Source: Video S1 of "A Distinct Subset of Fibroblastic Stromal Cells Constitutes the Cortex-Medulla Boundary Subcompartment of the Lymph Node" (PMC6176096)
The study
The authors use reporter mice, tissue sections and live imaging to map the fibroblastic stromal cells supporting different regions of the mouse lymph node, and to examine immune cells in those regions, including the deep cortex periphery (DCP), the part of the cortex next to the medulla.

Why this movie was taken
To follow B cells in two areas within one field. B cells labelled with the dye CMTMR (red) were injected intravenously into a wild-type B6 mouse; 24 h later a skin-draining lymph node was explanted, kept at about 36 °C in flowing oxygenated medium and imaged by two-photon microscopy from the medullary side. Blue is collagen fibres (second harmonic generation). The grey pseudo-surface marks the follicle; the rest is extrafollicular, including the DCP and medulla. Lines are tracked cell paths: orange in the follicle, green outside. Single panel, 72 µm z-projection, one frame about every 20 s for about 30 min (clock printed). Scale bar 100 µm.

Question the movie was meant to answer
How do B cells move inside the follicle and in the extrafollicular area, and does their movement differ between the two?

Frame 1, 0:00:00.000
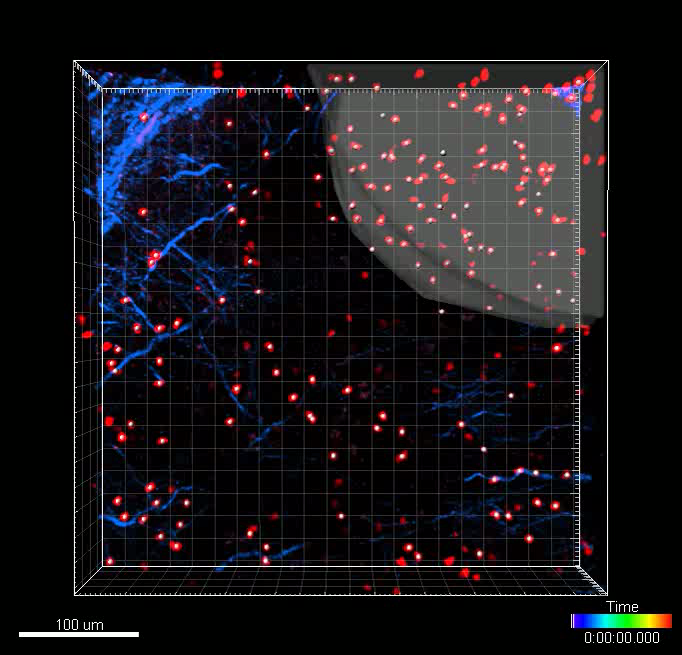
Transferred B cells have had 24 hours to enter this lymph node and distribute themselves through it. From other work, naive B cells enter mainly across high endothelial venules, then crawl over stromal networks. CXCL13 from follicular stroma draws them through CXCR5 into follicles, where they survey antigen for hours to a day or so before leaving through cortical or medullary sinuses, guided by S1P. Cells outside the follicle could therefore be recent arrivals, cells on their way out, or cells lingering in the deep cortex periphery, and a single frame cannot separate these.

The CMTMR-labelled cells are densest in the follicle, consistent with successful homing, yet many are scattered through the extrafollicular area, some beside collagen strands. Those strands, and the thick bundle that is probably capsule or a trabecula, show only the fibrous part of the scaffold; the fibroblastic cells, vessels and sinuses are unlabelled, so the dark spaces are not empty tissue. Unlabelled host lymphocytes also surround the labelled cells, which are only a sample.

Most labelled B cells look compact, but motility cannot be judged yet: the pale dots on them are tracking marks, and no paths have accumulated. The movie will test whether B cells migrate differently in the two territories.

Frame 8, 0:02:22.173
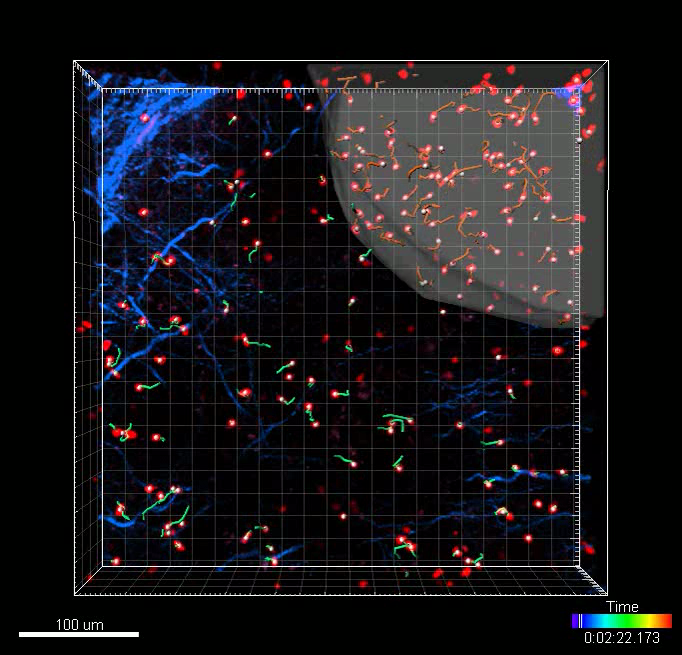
B cells are crawling in both territories, so those outside the follicle are not simply stalled there. The short paths are mostly tens of micrometres or less: the longer ones, about 20 to 35 µm in just over two minutes, imply roughly 10 to 15 µm/min, a brisk amoeboid pace. They point in many directions and several hook or double back, with no common flow toward or away from the follicle, which argues against tissue drift or bulk fluid carrying the cells.

A difference is already hinted at. Most tracked follicular B cells have laid down a path, whereas outside, migrating cells mix with ones that have hardly moved, including several along a collagen strand near the follicle-distal side. Follicular cells are probably driven by CXCL13–CXCR5 signalling on follicular stroma; outside, sparser cues, adhesion, or confinement in medullary spaces could slow some cells. Dying cells would also look static. I see no convincing boundary crossing, and two minutes is too short to compare speeds or persistence.

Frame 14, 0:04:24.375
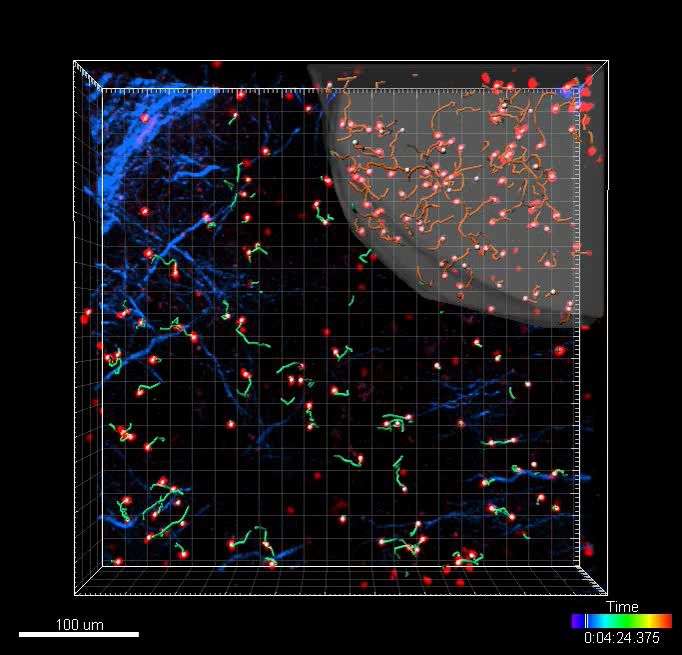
Follicular B cells keep exploring while the extrafollicular population splits more clearly into movers and lingerers. Inside the follicle, most paths have lengthened, and they turn, cross and overlap in a mesh. The longer ones reach roughly 40 to 50 µm, so the brisk pace is being sustained. Their scattered headings suggest a meandering search rather than convergence on one target. Probably, CXCL13 keeps these cells motile while the unlabelled stromal network guides their turns.

Outside, some cells have crawled about 30 to 40 µm, so migration there is not abolished. Others have barely shifted or retrace small loops, including cells beside the collagen strand farther from the follicle. Local adhesion, confinement or weaker motility cues could explain this; collagen contact alone cannot, because some nearly stationary cells lie away from visible fibres.

A few extrafollicular paths have lost their cell, probably because it left the imaged depth or the tracker lost it, so a short path need not mean arrest. I still see no clear crossing of the follicle border.

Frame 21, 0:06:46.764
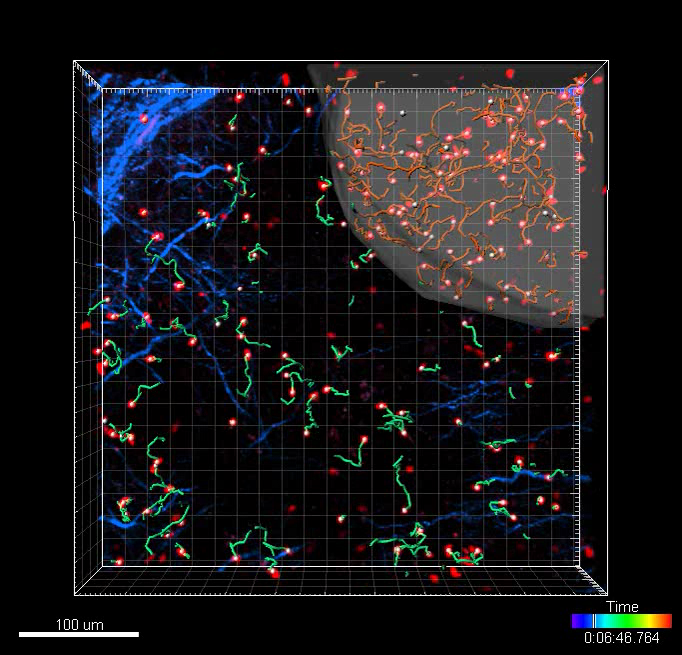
Follicular B cells continue their meandering search, and their accumulated paths now cover most of the follicle interior with no shared heading. The mesh overstates the contrast with the outside, because labelled cells are over three times denser in the follicle; the fairer comparison is cell by cell.

On that basis the contrast persists: over this interval the typical follicular cell was displaced about 11 µm and the typical extrafollicular one about 7 µm, and those displaced by less than 5 µm made up about one in eight inside but more than one in three outside. One B cell just outside the follicle crawled about 19 µm toward its border, at roughly 8 to 9 µm/min, and stopped some 14 µm short. Another has moved along the follicle's flank, while others travel in unrelated directions, so there is no collective attraction to the follicle. If CXCL13 reaches this zone, it is probably only one of several competing cues. Meanwhile, several isolated cells have stayed within a few micrometres of their earlier positions, and small groups in the extrafollicular area keep looping over the same ground. That local retracing shows active motility without much net displacement, suggesting retention by local cues or confinement rather than immobility.

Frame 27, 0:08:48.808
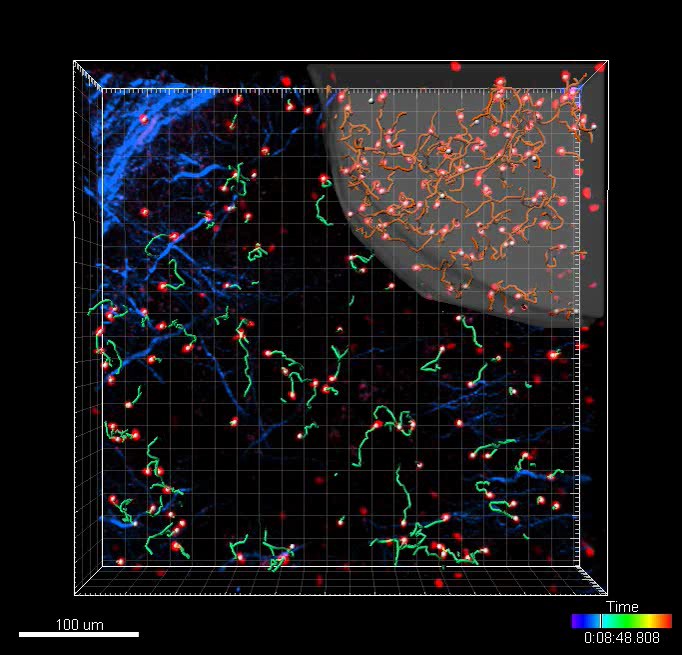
Follicular B cells are still actively surveying. Their older path segments are disappearing while fresh ones replace them, so the mesh is maintained by ongoing crawling. The lines keep only about the last seven minutes, so a short path need not mean little total travel.

Outside, the B cell that had approached the follicle slowed near its edge, gaining only about 7 µm in two minutes and ending roughly 10 µm short of it. Two neighbours slightly farther out covered more than 20 µm each (roughly 10 to 12 µm/min), one hooking back toward the follicle and the other heading away. Cells in the same neighbourhood thus choose opposite directions, so any follicular attractant is probably weak here or overridden by local stromal contacts and each cell's responsiveness.

Several extrafollicular cells remain nearly fixed beside these movers. A tissue-wide loss of viability therefore seems unlikely, but adhesion, confinement or individual cell death remain possible.

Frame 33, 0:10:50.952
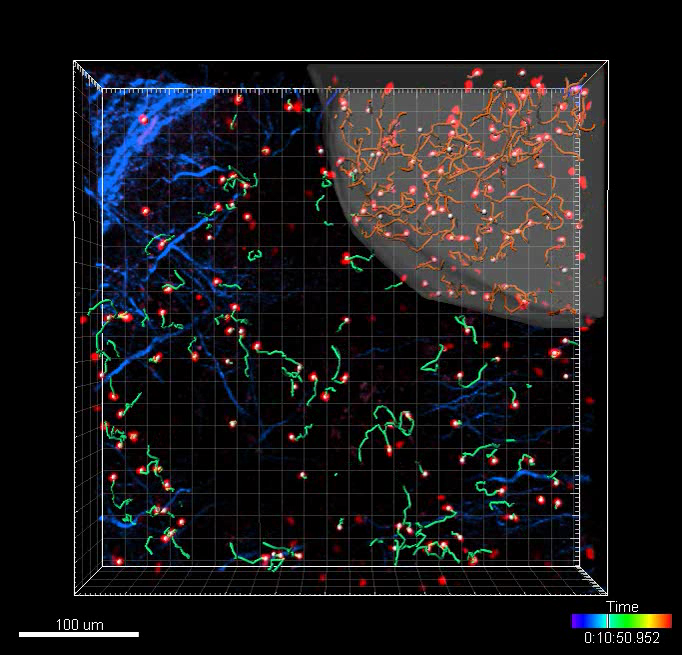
The follicle border is behaving as a place where individual B cells make different choices. A B cell just outside it held still for about a minute, then crept roughly 12 µm to overlap the edge. It is the best candidate so far for entry, though in this deep projection it could lie above or below the follicle. Farther along the border, a B cell, probably the one I described as stalled, turned round and retraced about 10 µm of its own path outward. A pause, then reversal, suggests the cell stayed motile and was probably steered back along stroma or by competing cues.

Inside the follicle, most B cells keep meandering, but near the lower border some circle over the same small patch, so local retracing is not unique to the extrafollicular area. The clearer difference remains the outside cells that have barely shifted, including some far from collagen, while neighbours still crawl.

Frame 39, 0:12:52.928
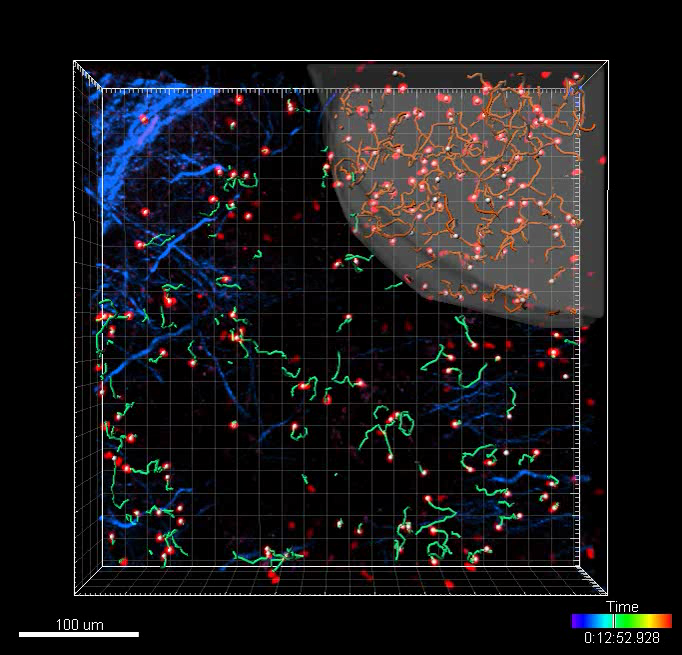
B cells outside the follicle still range from brisk crawling to near-arrest, and some combine movement with repeated turning. The cell that had turned back just below the follicle's border continued about 13 µm farther out, roughly 7 µm/min, and now lies nearly 30 µm from the edge. It had approached from outside, so this is a reversed approach rather than an exit. A B cell beside a collagen strand left its curved, local path and moved about 19 µm, so contact with that region need not hold a cell in place. Its delay is better explained by reversible adhesion or a change in direction. By contrast, several isolated cells have again shifted only a few micrometres, making lasting retention, or death of individual cells, more plausible for them.

The border cell I proposed as entering has mostly lingered near the edge, which weakens that interpretation. Inside, B cells keep replacing old path segments with new turns, and the small group near the lower border still circles locally. Their search therefore continues without visible convergence.

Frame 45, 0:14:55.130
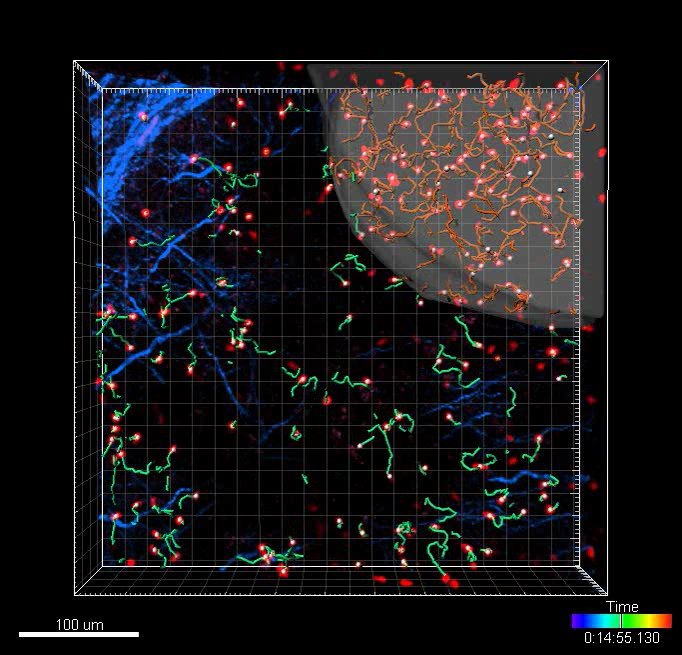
Extrafollicular B cells remain capable of brisk migration, and here one seems to follow the fibrous scaffold. Near the thick collagen bundle, a B cell left a tightly turning path and crawled about 24 µm beside a strand, roughly 11 to 12 µm/min. Finer lymph node collagen is ensheathed by fibroblastic reticular cells [PMC6922347], so the B cell is probably crawling on unlabelled stroma rather than on bare fibre. Another, near a second strand, covered about 20 µm. Several isolated cells still moved only a micrometre or two, sharpening this heterogeneity.

At the follicle border, B cells now cross the modelled edge in both directions. One crawled about 14 µm from just inside to just outside, and its path changes from the follicular to the extrafollicular class, the best-supported exit so far. On the flank, another follicular cell slid out about 9 µm while one of two neighbours there moved about 14 µm inward. The earlier candidate for entry slipped back out about 8 µm. The edge is an approximate surface, so these may be short excursions rather than commitments. Follicular B cells keep meandering, and the lower-border group still retraces its patch.

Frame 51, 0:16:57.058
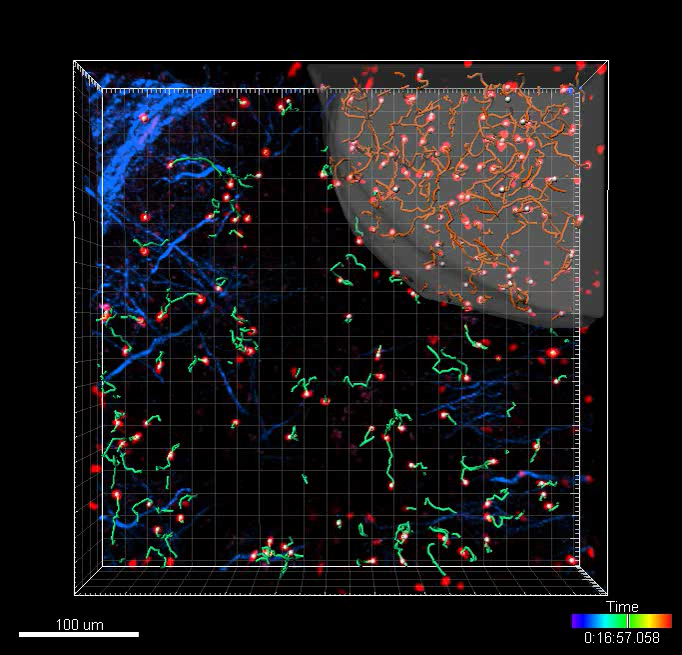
B cells outside the follicle show that migration mode can persist or change within minutes. The cell beside the strand near the thick collagen bundle has crawled another 20 µm or so (about 10 µm/min) toward the bundle, extending a smooth arc. Two intervals of steady travel strengthen the idea that it is following a stromal track, although the stroma itself remains unlabelled. By contrast, the cell that had moved outward below the follicle went about 6 µm farther along and came back to within a micrometre of where it began, so it kept crawling without net gain. Several isolated cells again shifted only a few micrometres at most, supporting long retention or individual cell death.

At the border, excursions are being reversed. The B cell that had exited crept back roughly 10 µm along the follicle edge, and the flank cell that had slid out returned about 8 µm to overlap it. Farther along the lower border, a B cell from outside moved about 15 µm inward, and its path changes to the follicular class, which supports entry. This two-way traffic fits local patrolling, probably under weak or competing cues.

Follicular B cells still replace their paths in many directions, and the lower-border group keeps circling its small patch.

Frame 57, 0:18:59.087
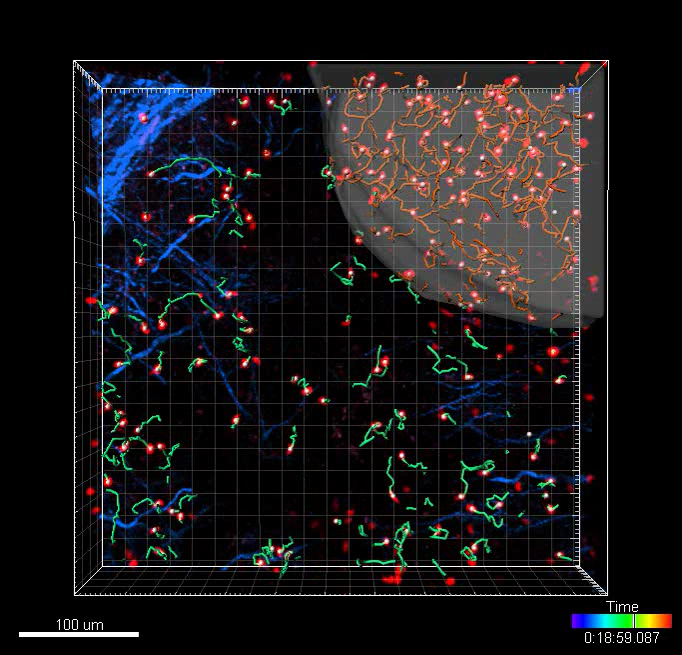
B cells outside the follicle keep mixing sustained travel, reversal and near-arrest. The cell approaching the thick collagen bundle extended its smooth arc by about 18 µm (roughly 9 µm/min), its third interval of steady travel. A second cell, farther from the bundle among the strands, lengthened another broad arc by nearly 20 µm. Such persistence fits guidance by unlabelled stroma, though intrinsic polarity could also sustain it.

By contrast, the cell that had been lingering below the follicle turned back about 16 µm along its own path toward the border, so its earlier outward move was probably patrolling. Deeper in the extrafollicular area, two B cells converged and now lie almost side by side; contact is uncertain in projection.

At the border itself, two B cells that had been moving in and out of the edge, including the earlier exiting cell, met there about midway through this interval and now both overlap the follicle, with fresh path in the follicular class.

Several isolated cells again barely shifted, whether near or away from collagen, and the group on the lower strand still loops locally. Follicular B cells keep turning over their mesh without a shared heading.

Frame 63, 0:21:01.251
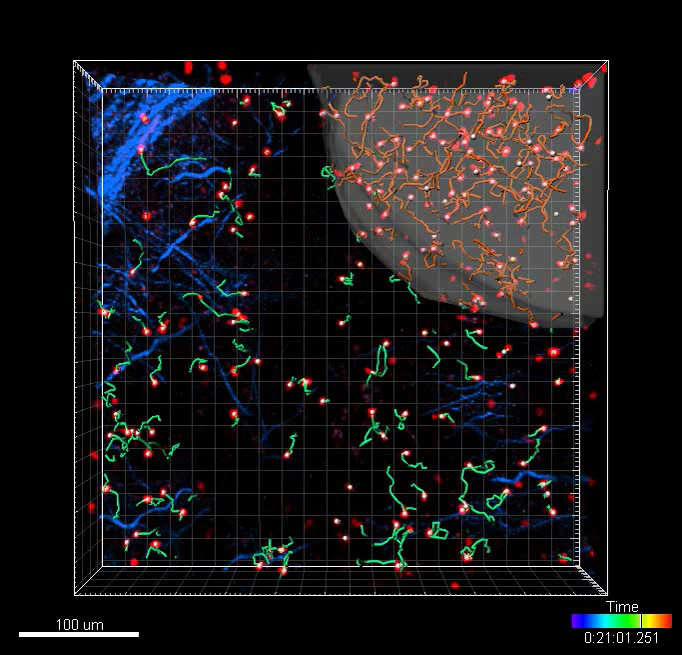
B cells outside the follicle keep polarised migration but change heading abruptly. The cell crossing toward the thick collagen bundle ended its smooth arc with a sharp turn, then crawled about 22 µm along the bundle's inner edge, roughly 11 µm/min. It kept its speed while redirecting, which suggests that it met a physical boundary or switched stromal tracks, rather than losing its drive.

At the border, the two B cells that met at the edge have crawled on together, about 15 µm farther in, laying path in the follicular class. This is the best-supported entry so far, because they kept going inward.

Below the follicle, two B cells separated along closely parallel paths: one moved about 15 µm toward the follicle, then paused, while the other ended a few micrometres farther out. A shared stromal corridor, if they used one at the same depth, would guide their route without dictating direction.

Several isolated cells, including a bright, rounded one below the follicle, remain fixed beside movers, so cell death stays possible for these. Follicular B cells continue meandering, with no convergence. A looping path at the follicle's flank has lost its cell; entry or tracking loss could explain that.

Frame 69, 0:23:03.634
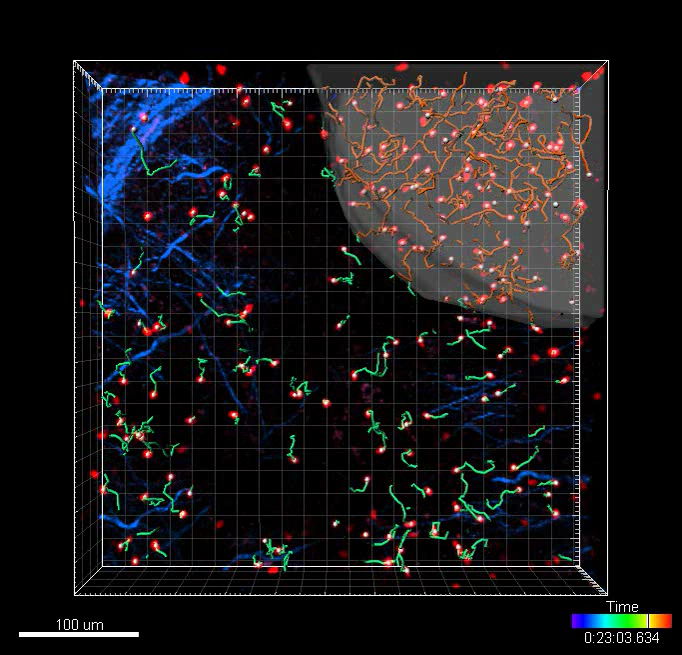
B cells outside the follicle keep switching between sustained travel and local searching. The cell that had turned sharply at the thick collagen bundle held its new course, advancing about 18 µm along the inner edge (roughly 9 µm/min). This fits a lasting redirection at a boundary or onto another stromal track, rather than a brief bounce. Deeper in the extrafollicular area, a B cell that had been tracing a closed loop broke out by about 11 µm, so local looping can be a temporary phase of a motile cell.

Beside the follicle, another B cell crawled about 19 µm roughly parallel to the border without entering, and the outer member of the parallel pair moved about 15 µm sideways, away from its partner. The cell that has been patrolling below the follicle, however, came about 12 µm back toward the border. Along the lower border, a follicular B cell has eased just past the edge, and its path now continues in the extrafollicular class: a small, slow exit of only a few micrometres.

Several isolated cells, including the bright rounded one, again stayed put. Follicular B cells keep renewing their meandering paths, with no shared heading.

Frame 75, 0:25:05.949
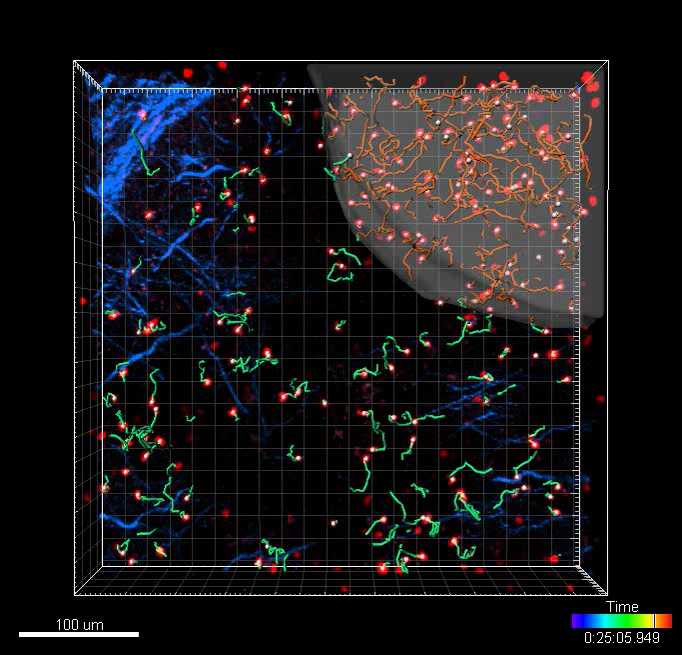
B cells at the follicle border keep probing it from outside. On the flank, a B cell first marked near the projected edge, close to where another had traced a tight knot, crawled about 16 µm inward during the second half of this interval and now overlaps the interior. Its origin in the knot is not shown, and its path is still in the extrafollicular class, so it probably lies above or below the follicle for now. Just below the follicle, the B cell that has been patrolling since early in the movie covered another 12 µm or so and reached the projected edge, so a reversed approach can be followed minutes later by a renewed one. Local CXCL13 sensing could bias such moves, but nothing here reports it.

Proximity still does not commit others. Farther along the flank, two neighbouring B cells stayed outside: one crept about 10 µm away from the border, while the other looped round toward it. The cell that had slipped out at the lower border moved about 9 µm along the outside. Deeper in the extrafollicular area, another lengthened its smooth path by about 17 µm toward the follicle.

The path along the thick collagen bundle has lost its cell, through departure from the imaged depth or tracking loss. The bright rounded cell and several others remain fixed, while follicular B cells keep meandering and the lower-border group stays local.

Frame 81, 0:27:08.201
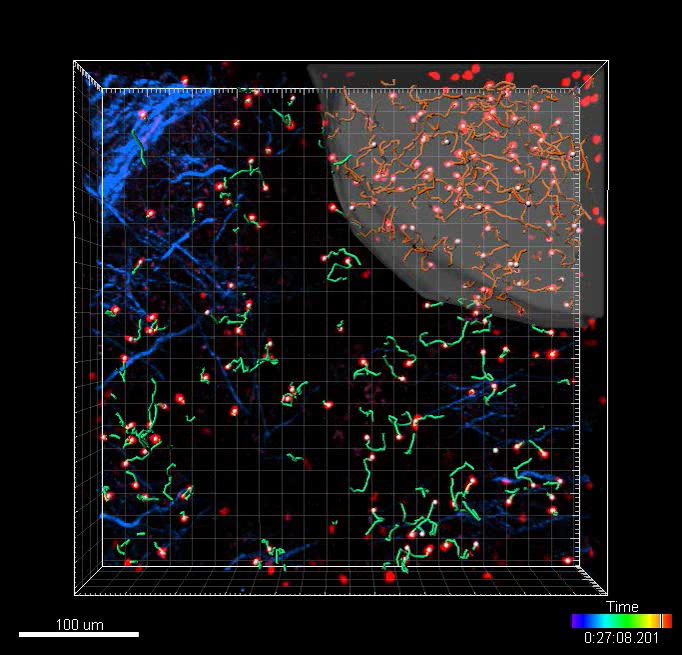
B cells at the follicle border cross its modelled edge in both directions. The flank cell that had moved over the interior crawled about 20 µm farther in, and its path now continues in the follicular class, so it most likely entered the follicle from above or below. Lower on the same flank, a B cell overlapping the edge crawled about 26 µm outward, and its path changes to the extrafollicular class, which supports an exit. The cell that had slipped out along the lower border stays just outside, while the long-patrolling cell overlapped the edge by a few micrometres before losing its mark, so its entry is unconfirmed. Individual cells therefore make opposite choices within the same minutes.

Farther out, two neighbouring B cells passed each other, one travelling about 20 µm away from the follicle and the other over 10 µm toward it. If they share a stromal corridor, it does not set their direction, although swapped tracks could mimic this crossing.

The bright rounded cell and several isolated others remain fixed beside movers, while follicular B cells keep renewing their meandering paths with no shared heading.

